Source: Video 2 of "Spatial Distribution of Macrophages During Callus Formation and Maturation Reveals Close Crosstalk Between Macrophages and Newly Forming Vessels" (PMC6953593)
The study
The authors cut a gap in the mouse femur (osteotomy) and follow macrophages and blood vessels during bone healing, using stained sections and longitudinal intravital microendoscopy through a lens implanted in the gap.

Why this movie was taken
It is one of four movies (days 2, 3, 4 and 5 after surgery) of the osteotomy gap in living, anaesthetised CX3CR1:GFP reporter mice (heterozygous females, 14 weeks old at surgery). The supplement lists this one as day 3; the main text cites it when describing day 4, so the day is slightly unsure. Green: GFP in cells expressing the fractalkine receptor CX3CR1, used here to track myeloid cells, including macrophages. Red: Qtracker 655, injected into the blood to label perfused vessels. Single panel, two-photon; each frame is an angled maximum intensity projection of a stack of about 18 planes, median filtered. About 1 min per frame; the printed clock (h:mm:ss) runs from 0:00:00 to 0:59:51. Field about 250 x 250 µm; scale bar 100 µm.

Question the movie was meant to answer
Where are the CX3CR1:GFP cells in the gap at this stage, what shapes do they have, do they move, and is there any perfused vessel signal?

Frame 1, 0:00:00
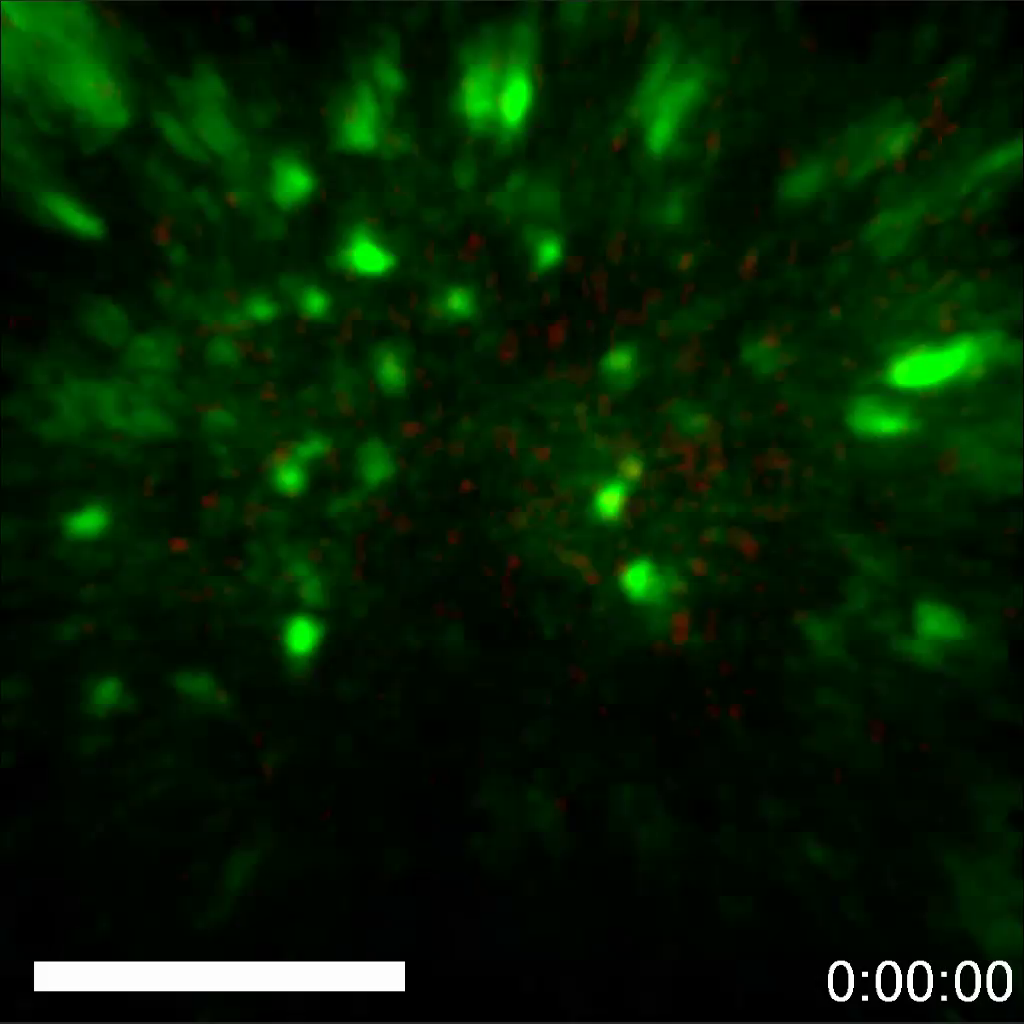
An osteotomy cuts through the bone, its marrow and their vessels, so the gap first fills with clotted blood and debris. Blood and marrow normally supply myeloid cells to such a wound; monocytes mature there into macrophages that clear debris and signal to stromal and endothelial cells, and vessels later grow in from the surrounding tissue. CX3CR1:GFP marks monocytes and many macrophages, though it cannot separate them and may miss CX3CR1-low macrophages. Qtracker, carried in the plasma, shows which vessels conduct flow. The hour of imaging asks whether the cells patrol or stay put, and whether blood reaches the gap.

At this early stage, myeloid cells have already populated the gap: some twenty bright GFP-positive cells, and nearly as many dimmer ones, lie singly or in small groups, with very few in one edge of the field. Those near the centre are mostly compact, roughly 10 µm across and without obvious long processes, which fits recruited monocytes or young macrophages. The stretched cells at the periphery all point outward, probably lens distortion rather than true elongation. Qtracker forms only faint, scattered specks, with no continuous tube, so no perfused vessel is evident here. One small spot carries both signals, perhaps from tracer uptake, autofluorescence or overlap in the projection.

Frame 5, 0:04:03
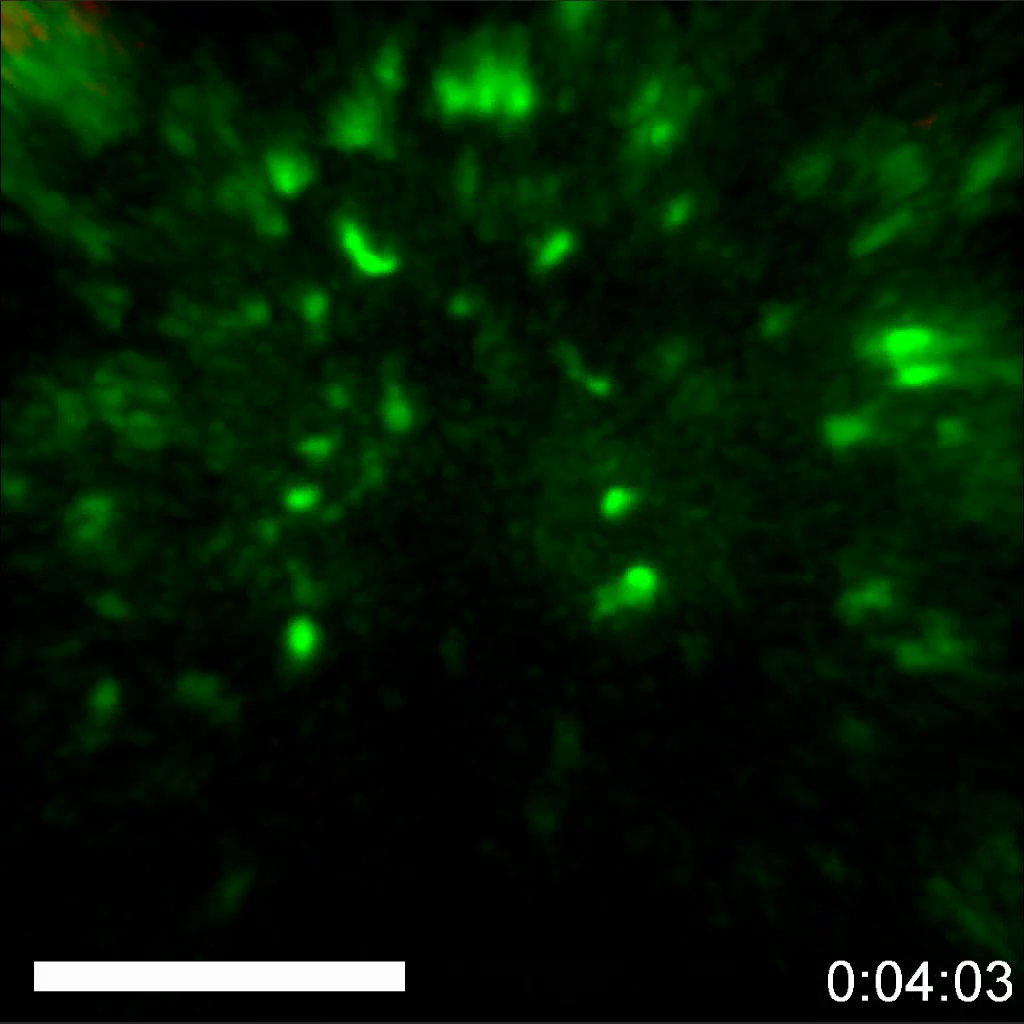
The gap's myeloid cells are crawling and reshaping within minutes, as live, probing cells do, though not all of them move. One central cell shifts about 9 µm in the first two minutes, then stalls, thins, and by the fourth minute extends a slender process in a new direction rather than back along its path. Another compact cell bends into a crescent, and a third puts out a short, blunt process while its body stays put. Actin-driven protrusion probably underlies these changes, perhaps as the cells sample clot and matrix. Other cells nearby barely move, which argues against whole-tissue drift. The brightest peripheral patch resolves into two bodies, which may be overlapping cells or two lobes of one cell; nothing here shows a division.

Most of the scattered Qtracker specks are gone within a minute, and the spot carrying both signals fades over three, so they were probably noise or fading background rather than vessels. From 0:02:02 faint tracer-channel signal shows at one far corner, but without a vessel shape; perfusion here remains unproven.

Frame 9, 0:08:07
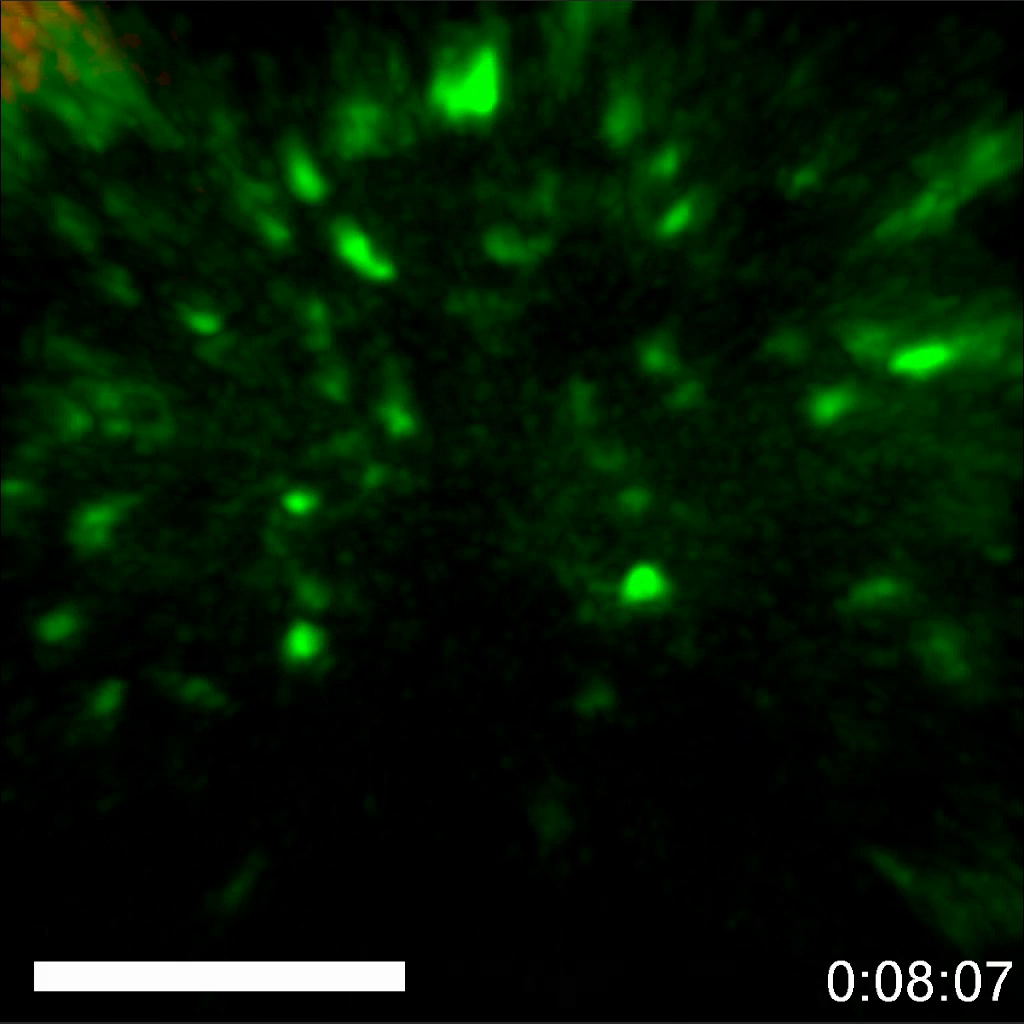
The gap's myeloid cells keep changing posture, and some appear to move into or out of the imaged tissue depth, while others hold their ground. The cell with the slender process crawls along it: within a minute its body sits where the process tip was, about 10 µm on, which fits an actin-driven front followed by the rear. It then dims and drifts partly back. Another compact central cell stretches into a thin body within a minute, then fades to a small remnant. Close neighbours stay bright and fixed, which argues against field-wide focus loss or bleaching; the dimming cells probably crawl out of the stack or spread thin. Elsewhere, two cells newly appear near the margin, so traffic seems to run both ways.

The cell with the blunt process retracts it and rounds up in place, and the crescent cell straightens without travelling, suggesting reversible protrusion as they sample locally. The peripheral pair of bodies becomes one within a minute, either because a lobe was withdrawn or because one cell left the imaged depth.

Tracer-channel signal at the far corner strengthens and persists while GFP there stays level, so it is neither random noise nor simple spill-over from GFP, but it remains speckled and shows no vessel outline.

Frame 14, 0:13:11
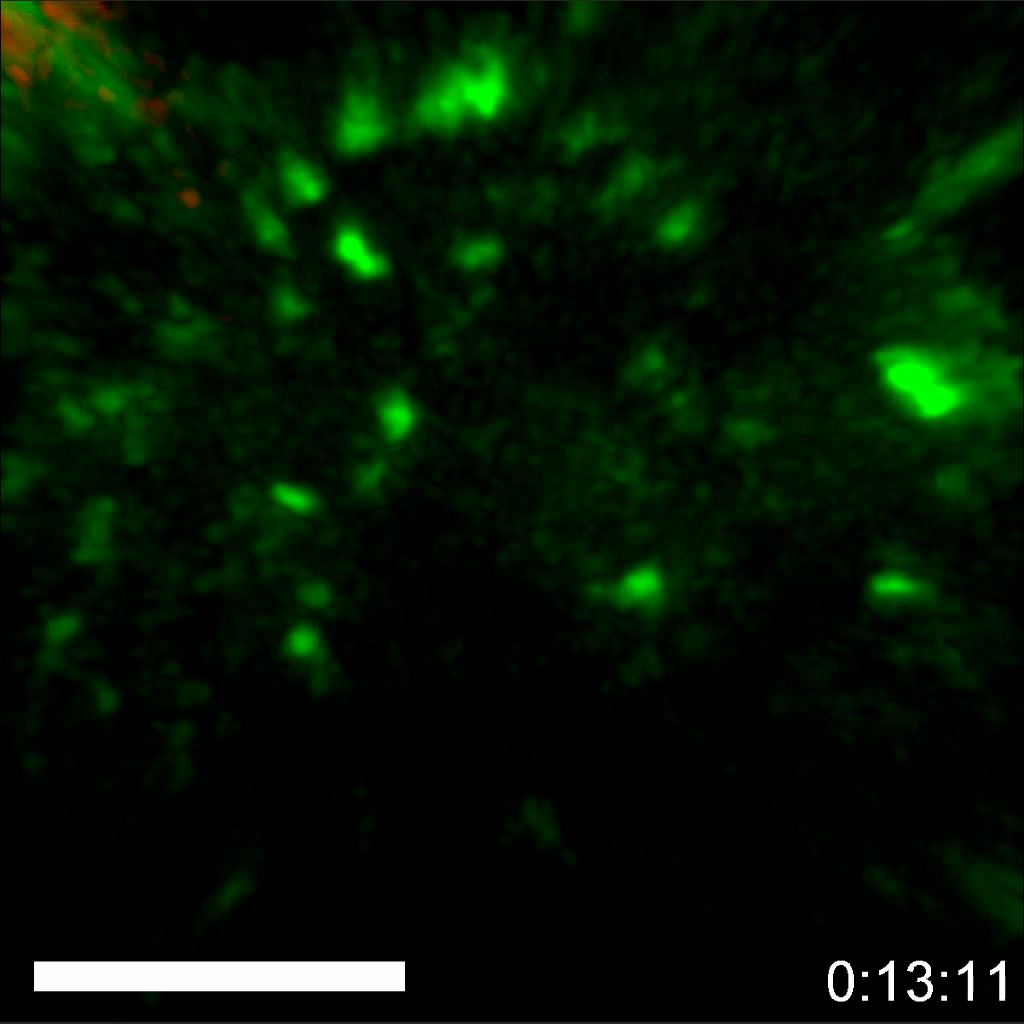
Individual myeloid cells in the gap remodel their protrusions while staying roughly in place. The clearest is a peripheral cell that starts as a smooth spindle pointing outward, puts out several short lobes by 0:11:10, and by 0:13:11 has become a stout body lying across its original axis. Lens distortion alone would not turn a cell, so this shape change is probably real, unless a dim overlapping neighbour has moved in to form part of the outline. Multiple competing protrusions, followed by one winning, would fit a macrophage sampling its surroundings.

A compact central cell likewise extends a short, faint process without moving its body, and a tailed cell nearby draws its tail in and rounds up. The cell that had followed its slender process spreads and fades from view by about 0:12:10. Beside the turning cell, a neighbour fades within two minutes, consistent with exchange through the imaged depth.

Qtracker-channel signal at the corner swells to a peak at 0:10:09, with specks scattering just inward, then falls back to about its starting level. GFP there hardly changes and the tissue does not shift, so spill-over and drift are unlikely; leaked tracer, uptake by cells, or a blurred vessel just outside the field remain possible. No continuous tube forms.

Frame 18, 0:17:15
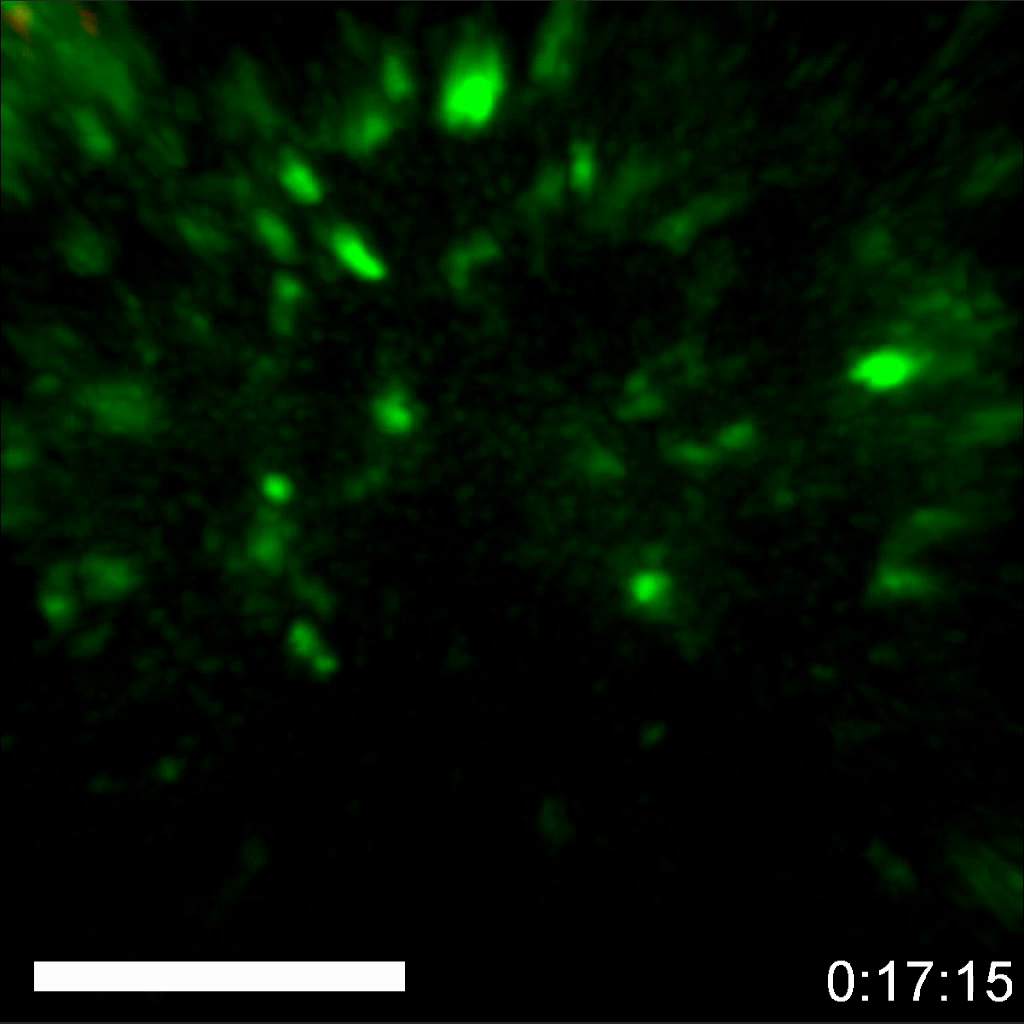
Some of the gap's myeloid cells now round up, repolarise and crawl, while neighbours stay anchored. The peripheral cell that had turned across its axis loses its lobed outline and becomes round by 0:15:13, then stretches into a spindle a minute later and shortens again. Its body ends roughly 10 µm further toward the centre, although lens distortion makes that distance uncertain. A probable explanation is that it withdrew competing protrusions and built a new actin-driven front. A thin cell that appeared near the margin by 0:14:12 also moves inward, mostly in the last two minutes. Two cells are too few to show directed recruitment.

Centrally, one elongated cell rounds up and shifts about 7 µm, and another withdraws its side process without moving. The cell with the earlier blunt process extends a small lobe again, supporting repeated local probing.

Qtracker-channel signal at the corner dwindles to a few specks while GFP-channel signal remains, so the earlier persistence did not last and a steadily perfused vessel is still unsupported.

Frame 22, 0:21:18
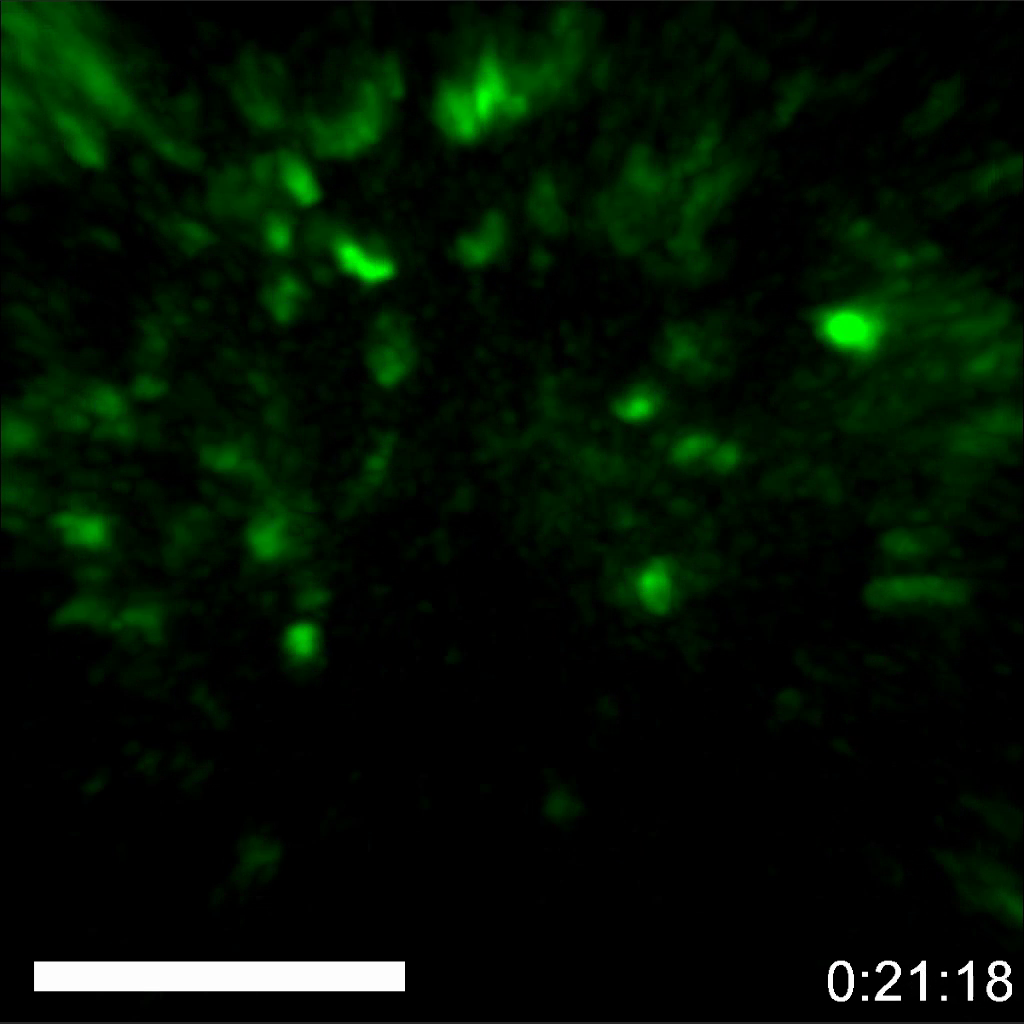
The gap's myeloid cells now show both sustained crawling and anchored probing. The brightest peripheral cell, probably the one that repolarised earlier, moves about 15 µm in four minutes, partly inward and partly sideways, while neighbours stay put. It stretches with a faint tail-like extension at 0:18:16, shortens, then grows lobes and compacts again, consistent with actin-driven protrusion and rear retraction. Its sideways component weakens any idea of simple migration toward the centre.

A second bright peripheral cell breaks from a smooth body into several lobes, though overlap could contribute. Centrally, one compact cell gives way at 0:19:17 to a dim, drawn-out streak, then to a broad, faint body roughly 15 µm away; it either crawled and spread or was replaced from another depth. A small neighbour vanishes, while two other cells change outline without travelling.

The last Qtracker specks at the corner disappear by 0:19:17. In this study's later-day recordings, clearly outlined vessels also lose their Qtracker signal within the hour, so this loss need not mean that flow stopped; the absence of any vessel outline while tracer was still visible is the better evidence.

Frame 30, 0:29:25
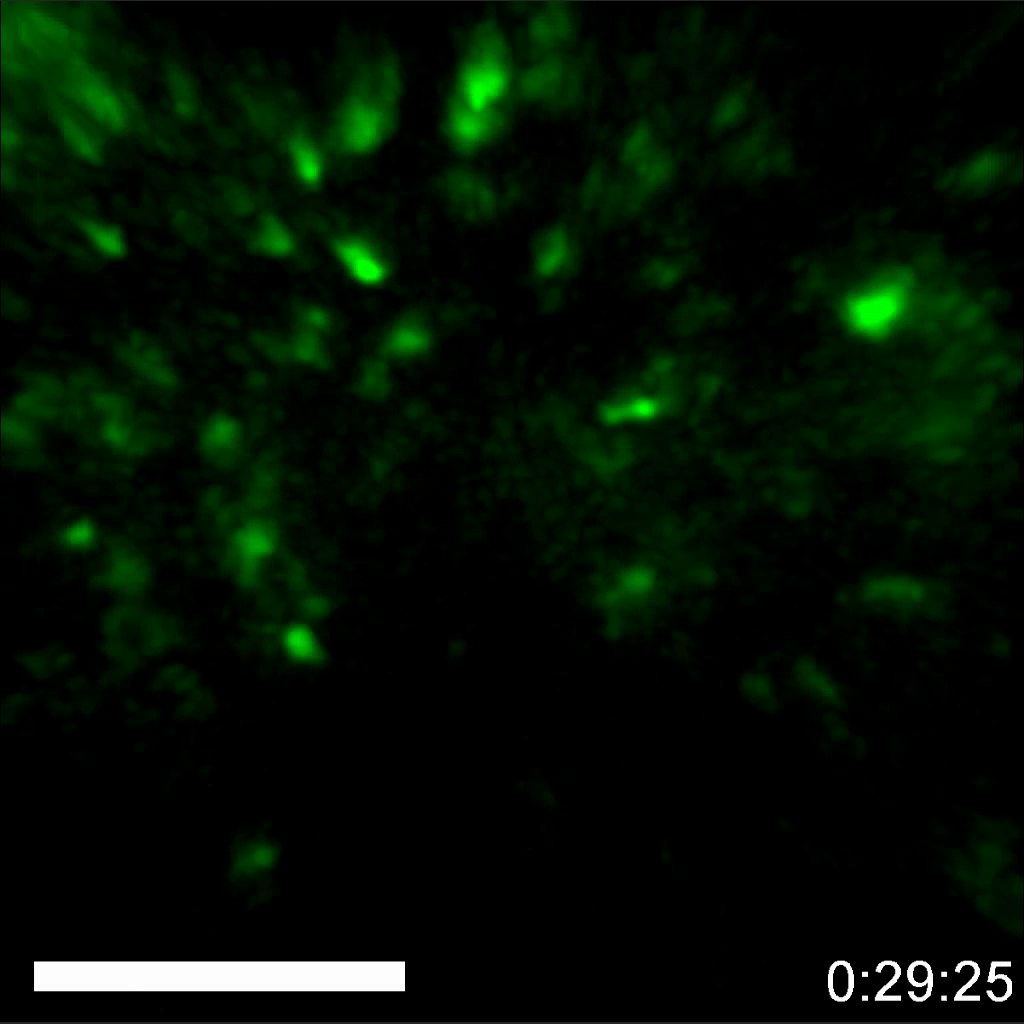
The myeloid cells keep probing, but their crawling brings little net advance. The brightest peripheral cell largely stops, stretches by 0:24:21 with a tail-like extension pointing outward, then shortens again; its body shifts about 7 µm outward over the last three minutes. After its earlier partly inward run, this looks more like back-and-forth searching than steady chemotaxis, though lens distortion may exaggerate the tail and the shift.

The bent cell nearer the centre draws out into a thin strand by 0:24:21 and thickens by the end without leaving its place, probably by reversible protrusion around an anchored body. Another compact cell lengthens in place. One dim cell gives way to a diffuse patch, then to a rounded cell about 20 µm away, which may be the same cell or a neighbour.

One bright central cell dims and broadens, a faint pair beside the lengthening cell disappears, and small bodies appear near the sparse edge, so exchange through depth probably continues. No Qtracker signal appears, but with the tracer already lost from view this says little about perfusion.

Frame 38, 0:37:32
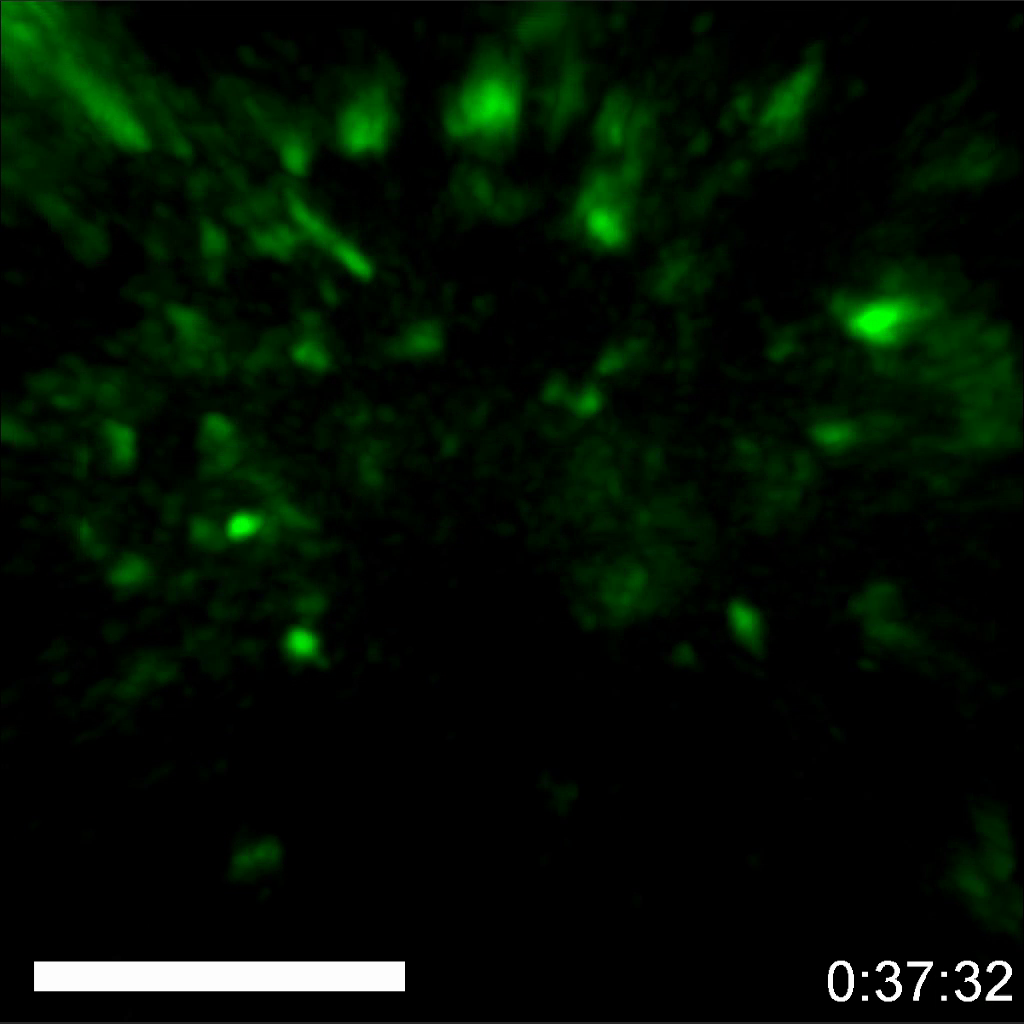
The myeloid cells keep probing around anchored bodies, while a few relocate. The bent cell nearer the centre cycles through postures: it curves, forks into two short arms by 0:32:28, rounds up by 0:34:30, then draws out into a narrow strand about 30 µm long by 0:37:32. Its inner end stays nearly fixed, which suggests an attached cell making and withdrawing actin-driven protrusions, though a thin neighbour could add to the strand.

The cell that had lengthened in place thins, shortens and swings its long axis, and its main body ends roughly 10 µm away. A third cell rounds up, moves sideways, then outward, ending about 15 µm away. These differing paths fit local searching more than a shared chemotactic pull.

One rounded cell scarcely moves throughout, so tissue drift cannot explain this. The brightest peripheral cell broadens and re-compacts near its place. Near the sparse edge a compact body brightens, either crawling in or rising into the imaged depth. No Qtracker signal appears.

